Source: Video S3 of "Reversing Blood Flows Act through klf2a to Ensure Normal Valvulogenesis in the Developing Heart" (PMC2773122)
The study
The authors use high-speed imaging of living zebrafish embryos to record heart motion and blood flow direction, then alter flow with morpholinos, drugs or temperature and examine the valves and gene expression.

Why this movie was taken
It is part of the basic description of flow in untreated wild-type hearts (CTL, control). Three panels show three stages; the caption says 36, 48 and 56 hpf, while the frames read 37-48, 48-55 and 50-60 hpf. The images look like transmitted light without fluorescence (probably the 216 frames/s brightfield set-up). Labels mark ventricle, AV (atrioventricular) canal and atrium. Bars below give scored flow direction in the AV canal (magenta box, upper bar) and atrium (blue box, lower bar): black +, atrium to ventricle; red -, ventricle to atrium; white 0, no flow. A white triangle marks the current time. Each panel has its own clock in ms, ending at 1291, 841 and 873. No scale bar.

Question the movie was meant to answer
In which direction does blood move in the AV canal and in the atrium during the heartbeat at each stage?

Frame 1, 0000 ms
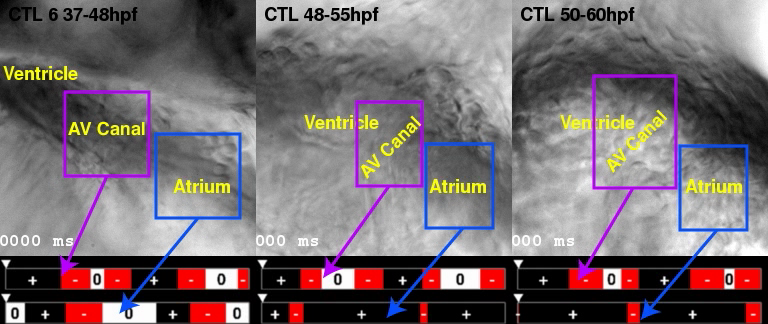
The embryonic zebrafish heart is a two-chambered pump: the atrium collects venous blood and squeezes it through the atrioventricular (AV) canal into the ventricle, which ejects it toward the outflow tract. Each chamber is a thin myocardial wall lined by endocardium, with cardiac jelly between. From other work, mature valve leaflets are not yet present at these ages, so one-way flow must rely on the timing of contraction and on the canal wall closing against itself, and some blood can slip back when the ventricle contracts. The canal's endocardial cells, which will build the valve, can sense the resulting shear. These untreated hearts therefore probe how often flow reverses there, and how that changes as the heart matures.

At the start, all three canals are scored as passing blood forward, which fits ventricular filling. The atria differ: the youngest is scored as still, the middle one as forward, and the oldest as briefly reversed just before forward flow. Grainy, rounded textures in and around the canal and atrium are probably red cells, the natural flow tracers in transmitted light. One still frame cannot show their direction or clearly separate the walls from blood, so the present state rests on the authors' scoring.

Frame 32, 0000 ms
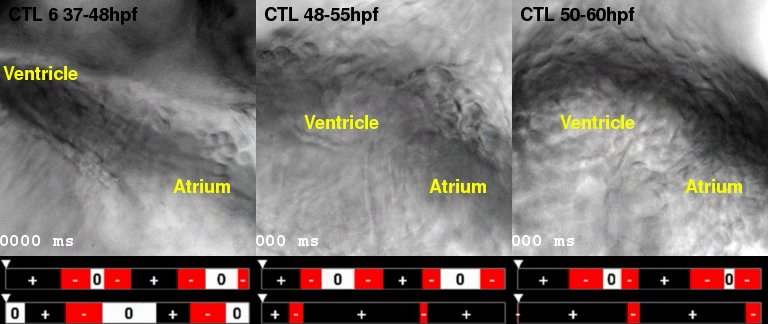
The hearts have not advanced: all three clocks and time markers still read zero, and the tissue is unchanged. Only the measurement boxes have gone, so the scored flow states stand as before.

The unobstructed view shows the tissue better. In the youngest heart, several rounded, cell-sized profiles sit at the atrial edge, and a granular cluster lies along the lower border of the canal. These may be red cells or cells of the heart wall; only movement will tell, because red cells should shuttle with flow while wall cells shift with contraction.

The scored record covers about two beats per heart. Spacing between successive canal reversals gives roughly 620 ms per beat in the youngest and 425-435 ms in the two older hearts, so the older pacemakers are firing faster, as is known for embryonic zebrafish hearts at these ages, though temperature also affects rate.

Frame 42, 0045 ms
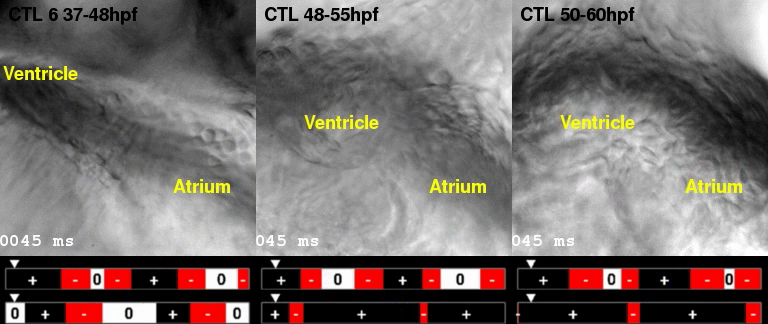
All three canals remain scored as forward, so this interval falls within ventricular filling, and here the blood itself can be followed in the youngest heart. Two red cells near the upper border of its canal travel toward the ventricle: the leading one moves about four cell diameters in 45 ms and the other trails it. The rounded cells at the atrial edge creep the same way by well under one diameter, while the atrium is scored motionless and the granular cluster below the canal stays put, favouring wall. Forward canal flow before measured atrial flow could reflect ventricular relaxation drawing blood in, or contraction of atrium outside the scored region.

In the 48-55 hpf heart, the rounded profiles beside the canal lose their distinct outlines and become fine streaks within 45 ms, while a curved border below the ventricle bows outward. The contracting atrium is probably moving blood and deforming the canal wall together. In the oldest heart, the thin oblique line between the chambers gives way to rounded, granular texture, perhaps canal walls parting as red cells enter; its atrium is now scored forward.

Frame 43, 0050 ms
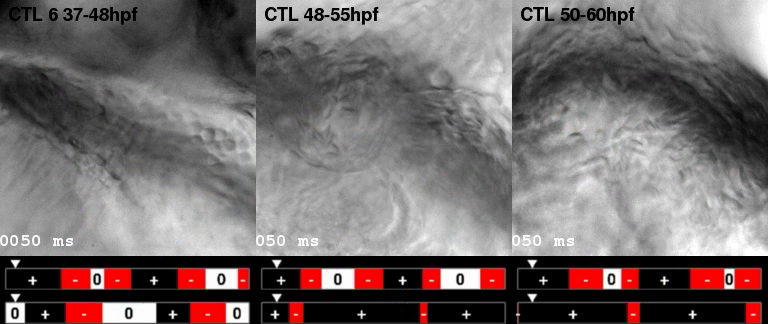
All three hearts are still filling their ventricles. Only about 5 ms has passed, roughly 1% of a beat, and no scored state has changed: the canals pass blood forward, the two older atria push it forward, and the youngest atrium is still.

In the youngest heart, the two red cells in the canal take another step toward the ventricle, the leading one by most of a cell diameter. The lower canal border, its granular cluster and a short oblique band toward the atrium all hold position, which supports reading those as wall. Blood therefore crosses this canal much faster than the wall deforms.

In the older hearts, fine texture beside the canal rearranges within this single step while the larger borders barely move. That also fits red cells travelling faster than the wall, though here the cells cannot be matched individually between frames. Blood probably also fills the middle ventricle, whose rounded outline is now unobstructed.

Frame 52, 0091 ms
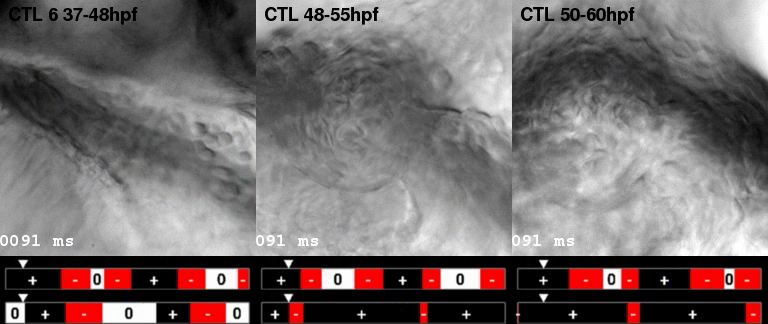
All three ventricles are still filling, but the middle heart looks close to the end of its atrial push. In the 48-55 hpf heart, the streaked red cells on the atrial side of the canal thin out until mainly a narrow dark line remains there. Meanwhile the ventricle's lower border bows outward around swirling texture, which fits blood moving from atrium into ventricle. Its atrium now sits at the edge of a scored reversal while the canal remains forward. A contracting atrium may be squeezing some blood back toward its venous inlet.

In the oldest heart, a small dark notch, with a curved band developing behind it, glides steadily in one direction over about 40 ms. That favours wall carried by contraction or filling over a free cell. Nearby red-cell texture turns over faster and ends in swirls.

In the youngest heart, the cells at the atrial edge move off toward the canal in turn: the foremost pull ahead while those behind advance about a cell diameter. They are red cells, and they are already flowing forward although the atrium is still scored motionless, with forward flow about to begin.

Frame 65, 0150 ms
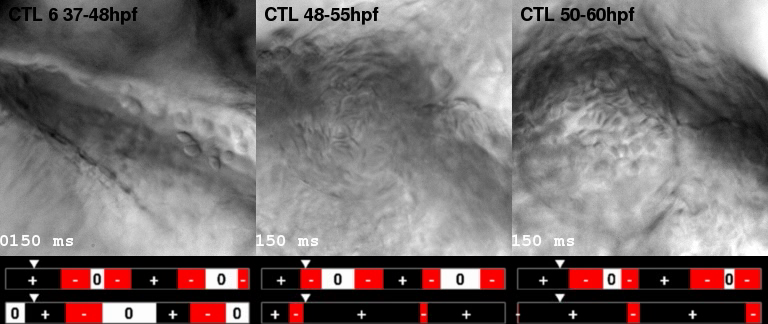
The three hearts are now at different points in the beat. In the youngest, the atrium has started its scored forward flow, and the rounded cells stream in a file along the upper lumen edge toward the canal while the lower wall barely moves. This firmly supports the earlier reading that they are red cells.

The 48-55 hpf heart has turned from filling to reflux. Its atrium passes through its brief reversal and returns to forward just as the canal reverses. Meanwhile the ventricle's smooth lower outline fades. The ventricle is probably starting to contract before the canal has sealed, pushing blood back while the relaxing atrium refills from its veins.

The 50-60 hpf ventricle looks nearly full. The dark notch slows and stops by about 130 ms, and red cells that had blurred past become individually resolved and nearly stationary. A curved border also appears below the chamber junction, perhaps wall drawing together, though canal flow is still scored forward.

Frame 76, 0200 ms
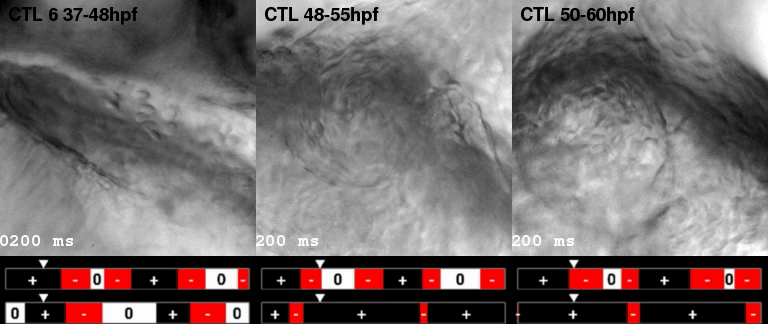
The two older hearts are now in reflux at the canal while their atria refill, and the youngest is still filling its ventricle. In the 50-60 hpf heart, the resolved, nearly still red cells of the full ventricle break into blurred, swirling texture. The border beside the canal draws slightly inward, and scored canal flow reverses shortly before 200 ms. Ventricular contraction is the likely cause. Granular texture on the atrial side from about 168 ms, with forward atrial flow, suggests venous refilling, so blood may be entering the atrium from both ends.

The 48-55 hpf heart is about 50 ms ahead. Red cells reappear beside the canal within a lengthening thin outline, probably the expanding atrial wall, supporting the refilling proposed earlier. Canal reversal has nearly given way to no flow, perhaps as its walls close, though closure is not visible.

In the youngest, resolved red cells keep travelling together toward the canal, slowly enough to follow individually, matching forward scores in both regions.

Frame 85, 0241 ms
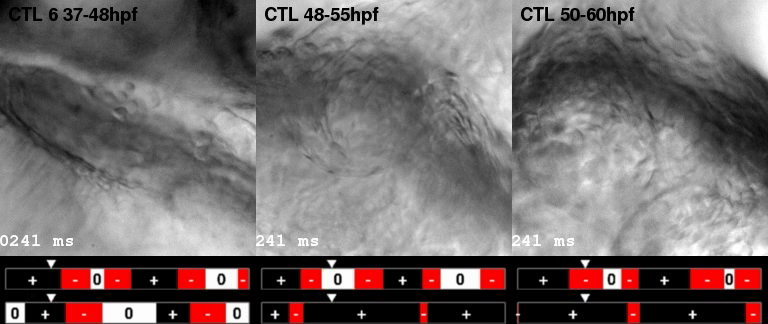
The three hearts now separate into late filling, reflux and a pause. In the 50-60 hpf heart the atrium is refilling while the canal is still scored reversed. A short dark band below the chamber junction lengthens into a smooth, rounded arc, and red cells swirl inside it, briefly resolved near 230 ms. This is probably the atrial wall stretching as blood arrives. It is separate from the thin dark wall that runs down from the junction, which shifts only slightly toward the ventricle. Reflux cannot be traced cell by cell.

The 48-55 hpf canal has passed from reflux to no flow. Red cells sharpen and crowd together on its atrial side, and the ventricle's rounded interior appears to shrink. Ventricular contraction has probably pressed the canal walls shut, holding incoming blood back, though closure itself is not visible.

In the youngest, red cells still advance toward the canal, with others following, but the leaders slow markedly, so filling is nearly over; canal reversal is scored about 50 ms ahead.

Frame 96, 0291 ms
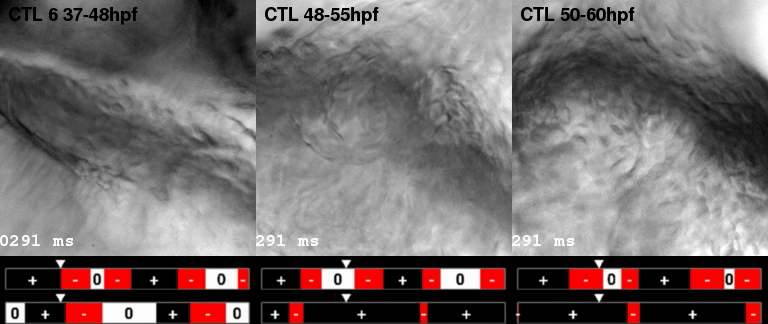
All three hearts are in or near ventricular contraction, at different points. In the youngest, filling ends and blood visibly turns round. Red cells that had advanced along the upper lumen edge come almost to rest by about 270 ms. From about 282 ms those at the atrial end of the canal start back toward the atrium, roughly 10 ms before canal reversal is scored and while cells nearer the ventricle are still almost at rest. Coarse oblique streaks develop on the atrial side at the same time. The likely cause is the ventricle starting to contract behind a canal that has not sealed.

In the 48-55 hpf heart the canal is still scored as having no flow. Resolved red cells pack into a widening cluster on its atrial side, supporting refilling against a closed canal, while the ventricle's rounded lower border stays drawn in.

In the 50-60 hpf heart, the arc spreads toward the chamber junction as resolved red cells fill behind it, strengthening its reading as expanding atrial wall. Ventricular cells beside the canal become crisp, so they are probably slowing as scored reflux nears its end. Two short dark folds persist there, possibly canal wall.

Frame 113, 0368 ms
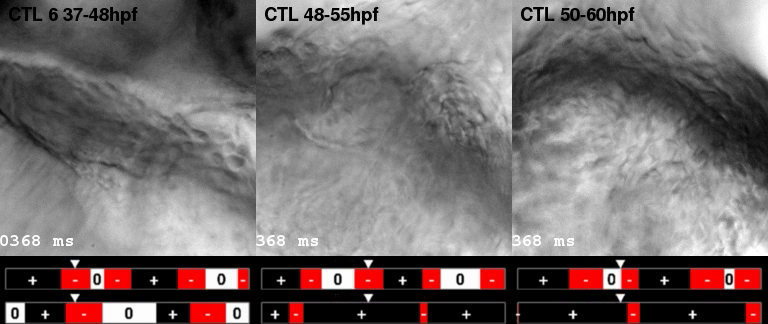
Reflux is now directly visible in the youngest heart. Red cells on the ventricular side follow one another back through the canal from about 295 ms, and one crosses about four cell diameters between about 327 and 359 ms to reach the atrial side. No further cell is seen crossing after that, although both regions stay scored as reversed. Large rounded red cells appear in the atrium from about 340 ms, and the lower canal wall hardly moves. The ventricle is probably driving this blood back before the canal walls meet.

In the 48-55 hpf heart, canal flow is scored reversed again from about 320 ms after its pause, while the atrium is still scored as filling. The ventricle's interior narrows to a lens with a smooth lower border, and red cells stay crowded in a broadening, elongated cluster on the atrial side. The canal has probably loosened before ventricular pressure has fallen, letting blood leak back; neither the opening nor the cells crossing it can be seen.

The 50-60 hpf canal has been scored as still since about 310 ms, and its second reversal is about to start. Red cells and short curved bands gather at the atrial side of the junction, fitting continued refilling against a closed canal.

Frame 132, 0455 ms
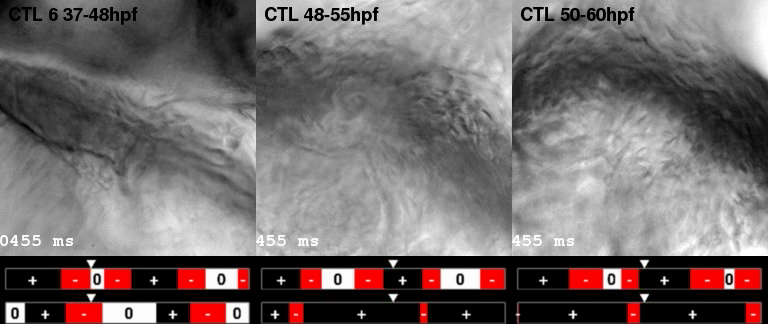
The two older hearts pass from reflux into a second filling phase, while the youngest reaches its pause. In the 48-55 hpf heart, the narrow ventricular lens loses its smooth lower border by about 440 ms, and curved, concentric texture appears in and below the chamber. The ventricle is probably relaxing and admitting blood: canal flow turns forward near 420 ms, though resolved red cells remain clustered on the atrial side.

In the 50-60 hpf heart, the thin oblique line at the junction returns by about 390 ms and fades by 455 ms, one beat after its first appearance, so it is probably canal wall. It persists while reflux is scored, so it need not mark a complete seal. Brief atrial reversal ends almost together with canal reversal, near 435 ms, perhaps as atrial contraction takes over.

In the youngest, transverse bands and a sharpening wedge form at the lower canal wall from about 395 ms, beside the fixed granular cluster. The walls are probably folding together, matching canal flow stopping near 445 ms; the atrium is still scored reversed.

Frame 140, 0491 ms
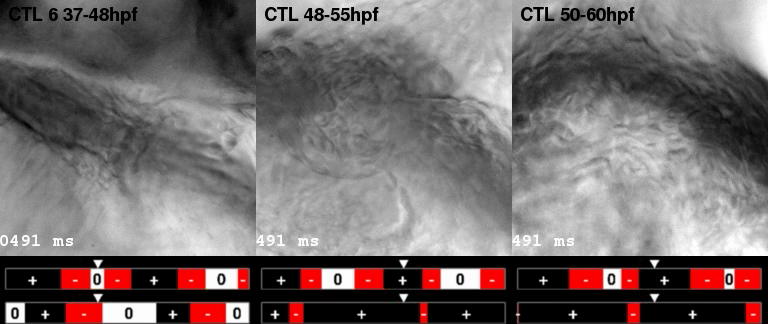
The two older hearts are in their second filling phase, and the 48-55 hpf heart now shows the transfer most clearly. Its crowded red cells on the atrial side thin out over 36 ms, while the overlying thin wall sharpens, flattens and moves inward, carrying a rounded bulge on its outer face. Across the canal, the ventricle regains a rounded lower border around swirling texture from about 468 ms. Atrial contraction is probably now driving the filling, reinforcing whatever ventricular relaxation began; both regions are scored forward, as in the first beat.

In the 50-60 hpf heart, granular red cells on the atrial side lose definition and curved streaks form beside the canal, fitting faster forward flow, though emptying cannot be separated from motion blur.

In the youngest, the folds across the canal persist with small shifts, and a rounded cell at the atrial edge barely moves. This supports a canal pressed closed, with the scored atrial reversal nearly spent.

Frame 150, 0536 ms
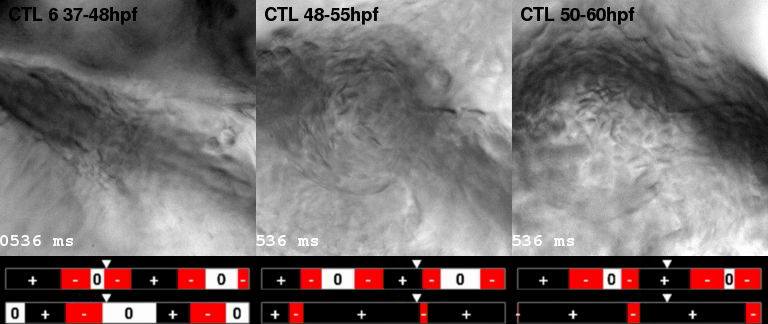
The older hearts are finishing their second atrial push, while the youngest canal loosens into a second reflux. In the 50-60 hpf heart, the dark notch returns near 514 ms and glides toward the lower side of the canal with a curved band trailing it, about one beat after its first passage. This repetition strongly supports wall carried by the heartbeat. Streaked red cells become resolvable in the ventricle by 536 ms, so inflow is probably slowing as it fills.

In the 48-55 hpf heart, the atrial cluster of red cells disappears by about 523 ms, leaving a dark line beside the canal, while the ventricle's lower border rounds outward. Atrial contraction has probably emptied this region; both scored reversals are about 15-25 ms away.

In the youngest, the folds across the canal fade by about 514 ms, just before scored reversal resumes near 520 ms, consistent with the walls parting while ventricular pressure still exceeds atrial pressure. Rounded atrial cells move little, matching an atrium now scored still.

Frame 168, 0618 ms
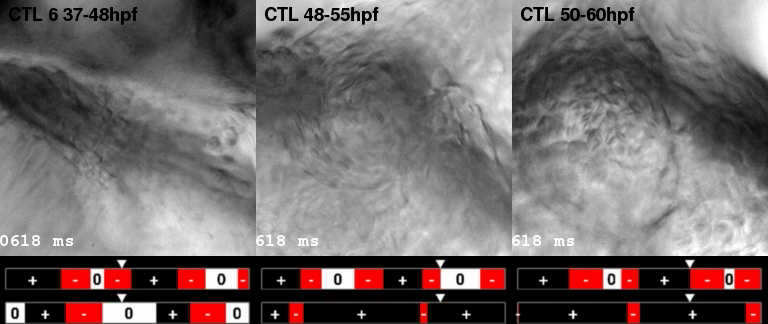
The youngest heart shows its second-step reflux directly, as a brief jet. A red cell enters from the ventricle at about 541 ms and shoots back through the canal, covering seven to eight cell diameters by about 564 ms. It then slows and stops at the canal's atrial end by about 600 ms and stays there. The rounded cells farther into the atrium hardly move, matching an atrium scored still, so the ventricle probably leaks only a small volume through a partly opened canal.

The 50-60 hpf heart passes from filling to reflux, and its canal boundary takes shape first. Dark oblique folds sharpen beside the canal by about 564 ms. A thin curved border then grows down from the chamber junction from about 577 ms and nearly meets them by 605 ms, while canal flow is still scored forward. Resolved, slow red cells lie on its ventricular side, and others gather on its atrial side from about 591 ms, so it is probably canal or ventricular wall. Scored reversal begins near 618 ms, so this boundary evidently does not seal the canal.

In the 48-55 hpf heart, red cells return beside the canal from about 564 ms beneath a lengthening outline, as in the first beat. The atrium is probably refilling, while canal reflux has just given way to no flow.

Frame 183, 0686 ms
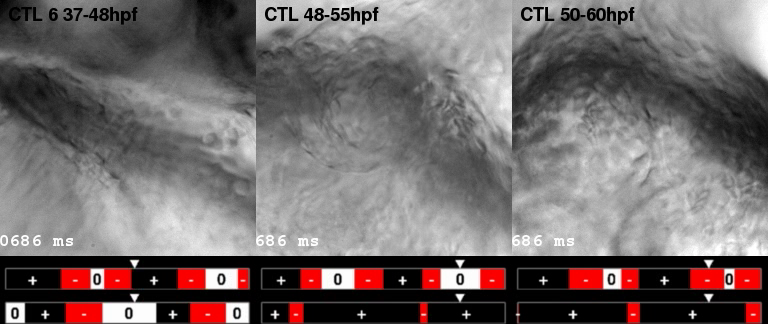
The youngest heart turns from reflux to filling, and single red cells show the change. A second cell leaks back from the ventricle from about 618 ms but stops partway into the canal by about 645 ms. Both it and the cell parked at the canal's atrial end then start moving toward the ventricle at about 655-660 ms, and canal flow is scored forward from about 670 ms. The rounded atrial cells are only beginning to creep after them, and the atrium is scored still. A relaxing ventricle could be drawing blood in first, as suspected at the start.

The 50-60 hpf heart moves deeper into ventricular contraction while its atrium refills. The thin border below the chamber junction shifts steadily toward the ventricular interior over the whole interval, so it is probably ventricular or canal wall pulled in by contraction. The dark oblique fold beside it lengthens into a smooth arc by about 664 ms, with red cells gathered on its atrial side, as in the first beat; this arc is probably expanding atrial wall. Canal flow stays scored reversed, so blood may enter the atrium from both ends.

In the 48-55 hpf heart, red cells pack more densely beside the canal as the ventricle's rounded interior tightens, again fitting refilling against a closed canal.

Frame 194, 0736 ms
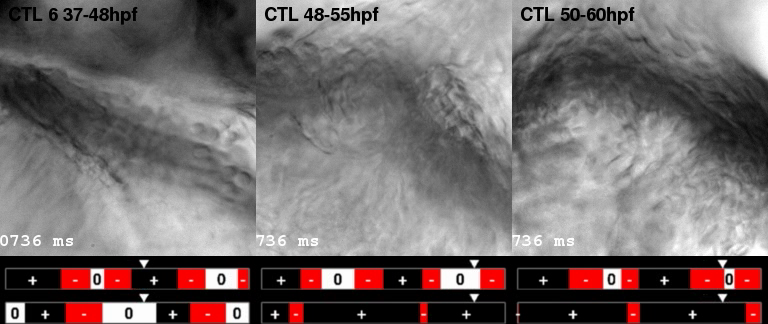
The two older hearts repeat late ventricular contraction, with their atria still refilling, one beat after their first pass. In the 50-60 hpf heart, the arc below the chamber junction spreads upward toward the canal and its edge softens, while resolved red cells fill in steadily behind it. This supports an atrial wall stretched by incoming blood. The paired dark folds move toward the ventricular interior and then fade, so they are probably canal wall displaced by contraction or by the expanding atrium. Scored reflux is just ending at about 736 ms, but no seal is visible.

In the 48-55 hpf heart, the ventricle's rounded interior flattens into a lens as its lower border draws up. Red cells pack into a longer, sharply edged mass on the atrial side of the canal, still scored as having no flow; second reversal is about 20 ms away.

In the youngest, the ventricle takes back what it had leaked: the red cell that had been parked at the canal's atrial end is carried through the canal and into the ventricle by about 714 ms. The foremost atrial cells follow by about one cell diameter, gathering speed, although their chamber is still scored motionless. This directly supports the forward canal score.

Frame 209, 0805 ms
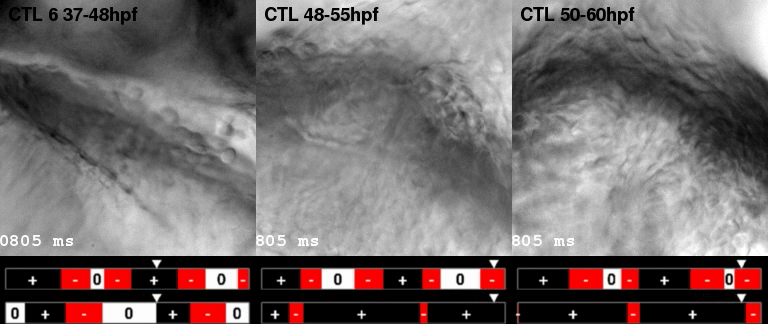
The youngest heart enters its second atrial push as both older hearts pass through their second reflux. In the youngest, red cells leave the crowd at the atrial edge and move along the upper lumen edge toward the canal. The leading one speeds up and crosses most of the canal between about 750 and 790 ms, before atrial flow is scored forward near 800 ms; others follow in a file. Blood from the atrial mouth therefore joins the filling stream before the scored part of the atrium moves, perhaps first drawn by the relaxing ventricle and then pushed by atrial contraction.

In the 48-55 hpf heart, canal flow reverses near 755 ms. The ventricle's lens keeps a sharp lower border while red cells stay crowded in the atrium, fitting sustained ventricular contraction with a leaking canal.

In the 50-60 hpf heart, canal stillness lasts only until about 775 ms, shorter than in the first beat, before reflux resumes. Thin oblique lines reappear at the junction, again probably canal wall, without stopping the scored reflux.

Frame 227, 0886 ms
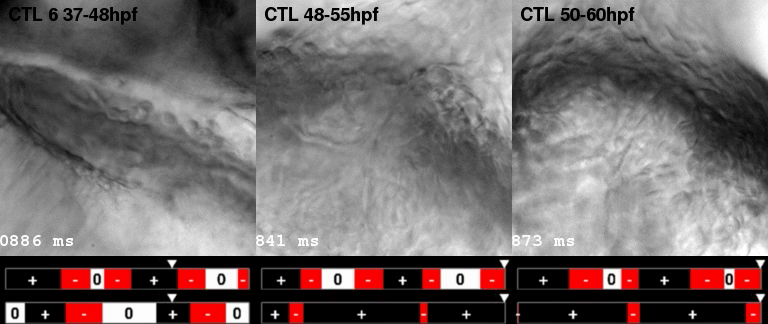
The youngest heart is near the end of its second ventricular filling, and its atrial push now visibly moves the canal wall. Red cells file along the upper lumen edge toward the canal, scored forward in both regions, and advance less per step after about 859 ms until the leaders are almost at rest; canal reversal is about 30 ms away. Along the lower border, the long, straight wall beside the granular cluster shortens on its atrial side while its ventricular side thickens and bows outward. Probably the atrial end is contracting as the ventricle fills, so the lower wall is not as immobile as I described in the first beat.

The older recordings end here, at 841 and 873 ms, with both canals still scored reversed. In the 48-55 hpf heart, red cells stay crowded in the atrium to the end. In the 50-60 hpf heart, the thin oblique line at the junction sharpens by about 859 ms, one beat after its last appearance, again favouring canal wall. Its atrium also turns reversed near 825 ms, so reflux probably reaches the atrium late.

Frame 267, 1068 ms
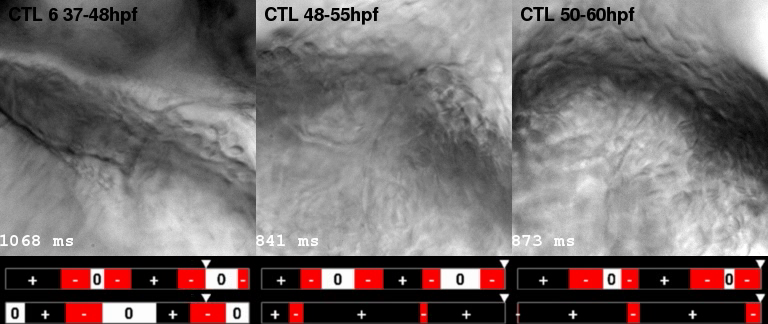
The youngest heart completes its second reflux, now with red cells visibly carried back, and its canal then closes, repeating the first beat about 620 ms later. The red cells filed along the upper lumen edge come to rest. The one nearest the atrium edges back from about 900 ms, the canal is scored reversed from about 915 ms, and those deeper in the ventricle stream back from about 940 ms. The last to be seen crosses to the atrial side between about 980 and 1005 ms. Meanwhile the bowed lower wall on the ventricular side draws into a smooth, straight line by about 977 ms, so the ventricle is probably contracting. Atrial reversal is scored about 65 ms after the canal's, longer than in the first beat. Rounded red cells then gather on the atrial side while a thin outline arcs above them, fitting an atrium distended by returning blood.

From about 1009 ms the lower wall kinks into a wedge beside the granular cluster. It sharpens and shifts toward the ventricle as a band forms across the canal. Its completion coincides with canal flow being scored as stopped, at about 1065 ms. This recurrence strengthens the reading of walls folding together, though only after substantial backflow. The older recordings are frozen.

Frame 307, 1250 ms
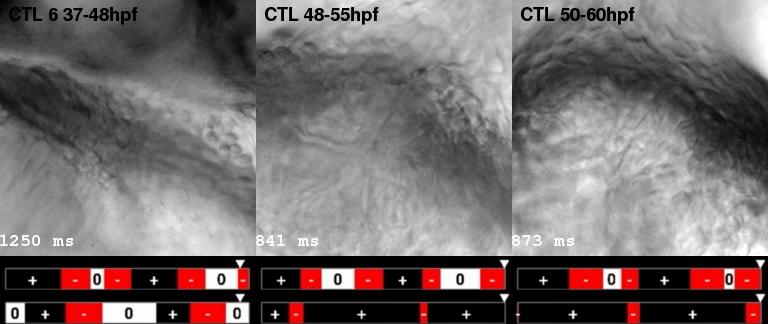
The youngest heart holds its canal shut, then loosens into a second-step reflux, as in the first beat. The wedge and the bands across the canal persist to about 1127 ms, shifting slowly toward the ventricle. They soften by 1159 ms and are largely gone by 1191 ms. A red cell then enters from the ventricle at about 1223 ms and shoots back into the canal, slowing as it nears the atrial end by 1250 ms, while reversal is scored from about 1240 ms. The walls therefore seem to part some 30 ms or more before blood crosses. Probably the contact gives way gradually while ventricular pressure still exceeds atrial pressure, though folds leaving the focal plane could look the same. The scored pause lasts about 170 ms, against about 75 ms in the first beat, so closure varies between beats.

The atrium stays scored reversed until about 1170 ms, roughly 100 ms after canal flow stops, so blood already returned is probably still moving toward the veins. Rounded red cells gather in the atrium, then stand almost still from about 1191 ms, matching its scored standstill. The older recordings remain frozen.

